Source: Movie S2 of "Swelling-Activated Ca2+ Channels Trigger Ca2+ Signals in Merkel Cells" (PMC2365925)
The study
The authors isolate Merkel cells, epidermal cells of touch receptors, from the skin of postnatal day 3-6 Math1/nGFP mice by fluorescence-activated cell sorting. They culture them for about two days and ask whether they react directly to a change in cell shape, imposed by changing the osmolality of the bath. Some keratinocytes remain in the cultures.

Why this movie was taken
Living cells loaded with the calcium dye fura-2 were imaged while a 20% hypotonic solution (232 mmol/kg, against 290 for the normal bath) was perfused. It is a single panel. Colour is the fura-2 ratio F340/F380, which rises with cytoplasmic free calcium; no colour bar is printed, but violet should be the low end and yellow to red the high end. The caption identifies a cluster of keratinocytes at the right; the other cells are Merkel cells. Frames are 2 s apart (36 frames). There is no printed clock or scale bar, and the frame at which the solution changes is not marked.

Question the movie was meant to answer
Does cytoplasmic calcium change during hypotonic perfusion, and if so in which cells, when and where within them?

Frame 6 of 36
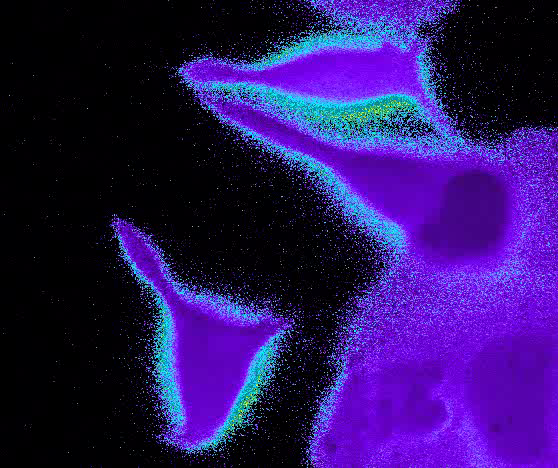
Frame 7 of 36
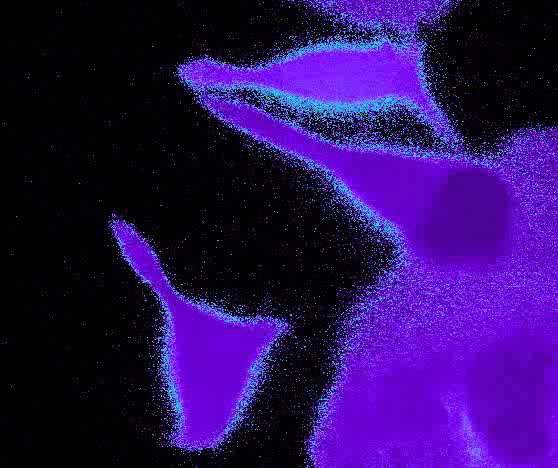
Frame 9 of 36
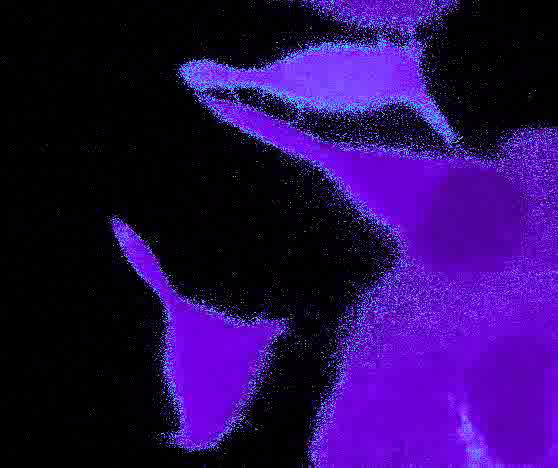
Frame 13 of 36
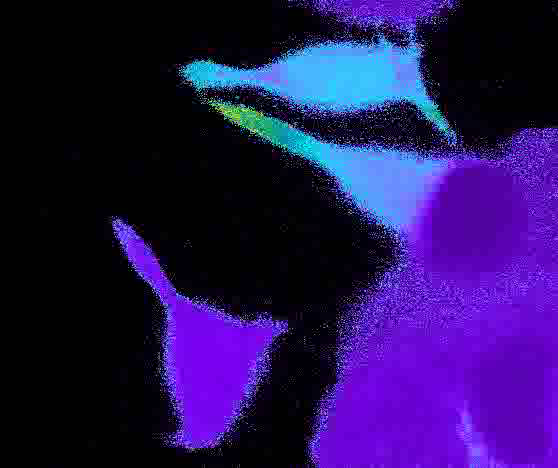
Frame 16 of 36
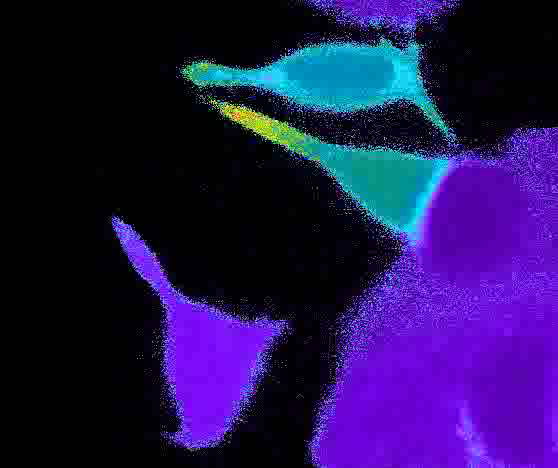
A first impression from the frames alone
Two Merkel cells start their calcium rise almost together, at ends lying side by side. The frames show the blunt end of the spindle cell and the neighbouring process tip of the long-process cell both ahead of their bodies at frames 9-12. The notes treat these as separate leads. Their adjacency raises the possibility of one shared starting site: a transmitter or ATP released by one end onto the other, a contact or junction, or local arrival of the solution. Other work credits Merkel cells with presynaptic-type release machinery, so local Merkel-to-Merkel signalling is plausible but is inference here. The spindle cell's opposite thin process also rises early, which argues against a single site. Independent high sensitivity of thin parts remains the simplest alternative.

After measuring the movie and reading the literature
Touch-cell processes respond first, neighbour or not
Two neighbouring touch-receptor cells begin their calcium rise at about the same frame at ends lying side by side, but a process on the far side of one of them and the process of a third, distant cell also lead their own cell bodies, so no signal between the two ends is needed, though none was tested for.

The decisive tests, blocking release or comparing paired with solitary cells, cannot be run on this movie. It holds one facing pair, and no other calcium movie exists. What follows rests on timing alone.

The blunt end of the spindle Merkel cell (A) and the process tip of the long-process cell (B) lie about 21 px apart. Their first rise is nearly simultaneous: frames 9.3 and 9.2 at 0.1 ratio unit above baseline, both about 1.6 frames before their bodies. Keratinocytes stay flat, and small patches do not fake early crossings. Just above this threshold the ends separate: B's tip leads by 1.0 frame at +0.2 and 3.1 at +0.4. So the observation is half right.

A shared starting site is not needed. A process leads its own body in 3 of 3 Merkel cells, 4 of 4 processes measured. Those include A's process on the side away from B's tip and the process of C, a distant cell responding later. Within A the rise does not spread from the facing end: the shoulder beyond the neck lags the body centre. A's far process is small and noisy, and its timing relative to the facing end is unresolved rather than shown equal.

My first reading, that thin parts respond first, did not survive the recheck. In A, width predicts onset at +0.1 (rho 0.70) but not at +0.2 (0.39) and its sign reverses at +0.4 (-0.29); A's thin neck ends up later than the body. At +0.1 distance from the facing site predicts A's onset as well as width. In B, distance from the tip predicts onset almost perfectly and width adds little, as expected if B's rise starts at its tip. In C the two are mixed. I keep only the narrower statement: processes lead their bodies in these three cells. Why they do is untested.

The authors already say processes often lead in dendritic Merkel cells, and offer confined volume, local calcium regulation or channel density. Fig 3B shows both ends raised. What remains unreported is the coincidence at two facing ends, in one pair.

I favour independent responses (about 75%). Signalling across the gap stays possible (about 10%): Merkel cells can release glutamate that reaches neurons within 20 µm, and fine protrusions are invisible with fura-2. Abutting Merkel cells in Fig 1C responding very differently argues against routine coupling. Flow direction is not stated. Calibration from compressed pseudocolour is approximate, and the caption's 2 s per frame conflicts with about 1 s in Fig 3C.

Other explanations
1. One shared site, transmitter or ATP across the gap: about 10%. For: near-equal first rise; onset in B ordered by distance from its tip; B leads, so B-to-A is the likelier direction; fine protrusions of 1-8 µm are invisible with fura-2; glutamate release by Merkel cells is known. Against: A's away-facing process leads its body too, C's process leads without a facing neighbour, and no spread through A's neck and shoulder. Not tested by any blocker.
2. Contact or gap junction: about 3%. For: hidden protrusions. Against: visible gap; the two ends diverge at once (1.63 v 0.96, frame 12); abutting cells in a Fig 1C chain differ strongly in response.
3. Local arrival of solution: about 9%. For: A and B precede C; flow direction unknown. Against: C's process lies further left yet is late, and A's far right process is early; 95% bath exchange takes 5.5 s.
4. Edge, focus or registration artefact: about 3%. Real at frames 5-7 and 10, but the rise is sustained, keratinocytes are flat and small patches do not mimic it.

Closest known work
Nearest: PMC2365925 (opened, source): same cells; process-first calcium is stated. Left as new: only the coincidence of first rise at two facing ends, in one pair.
PMC6580182 (opened by search terms): mechanically stimulated hamster Merkel cells release glutamate, not ATP, raising calcium in trigeminal neurons within 20 µm; neurons, not Merkel cells, are the target.
PMC10800296 (opened by search terms): calcium waves through oral epithelium after mechanical stimulation; not facing Merkel-cell ends.
PMC12485884 (opened by search terms): hypotonic calcium waves in HEK293T through connexin 43; many coupled cells, which differs from two separated ends here.
Searches in checks returned no report of facing-end synchrony in Merkel cells.

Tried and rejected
Thinness as the general rule: rejected in this recheck, because in A it fails above the lowest threshold and in B distance from the tip predicts better. Rim artefact from defocus or shift: real in frames 5-7 and 10, not the cause. Small-region bias: not found. Tiny 45 px regions for A's far process and C's tip were too noisy and were replaced. A second close approach, A's right process to B's body edge, shows no clear early rise (11.7 v 11.9 at +0.2; 9.6 v 10.7 at +0.1, difference interval -1.3 to 1.3) but is noisy and near a keratinocyte. The a check script stopped at C; C's correlations come from a check.

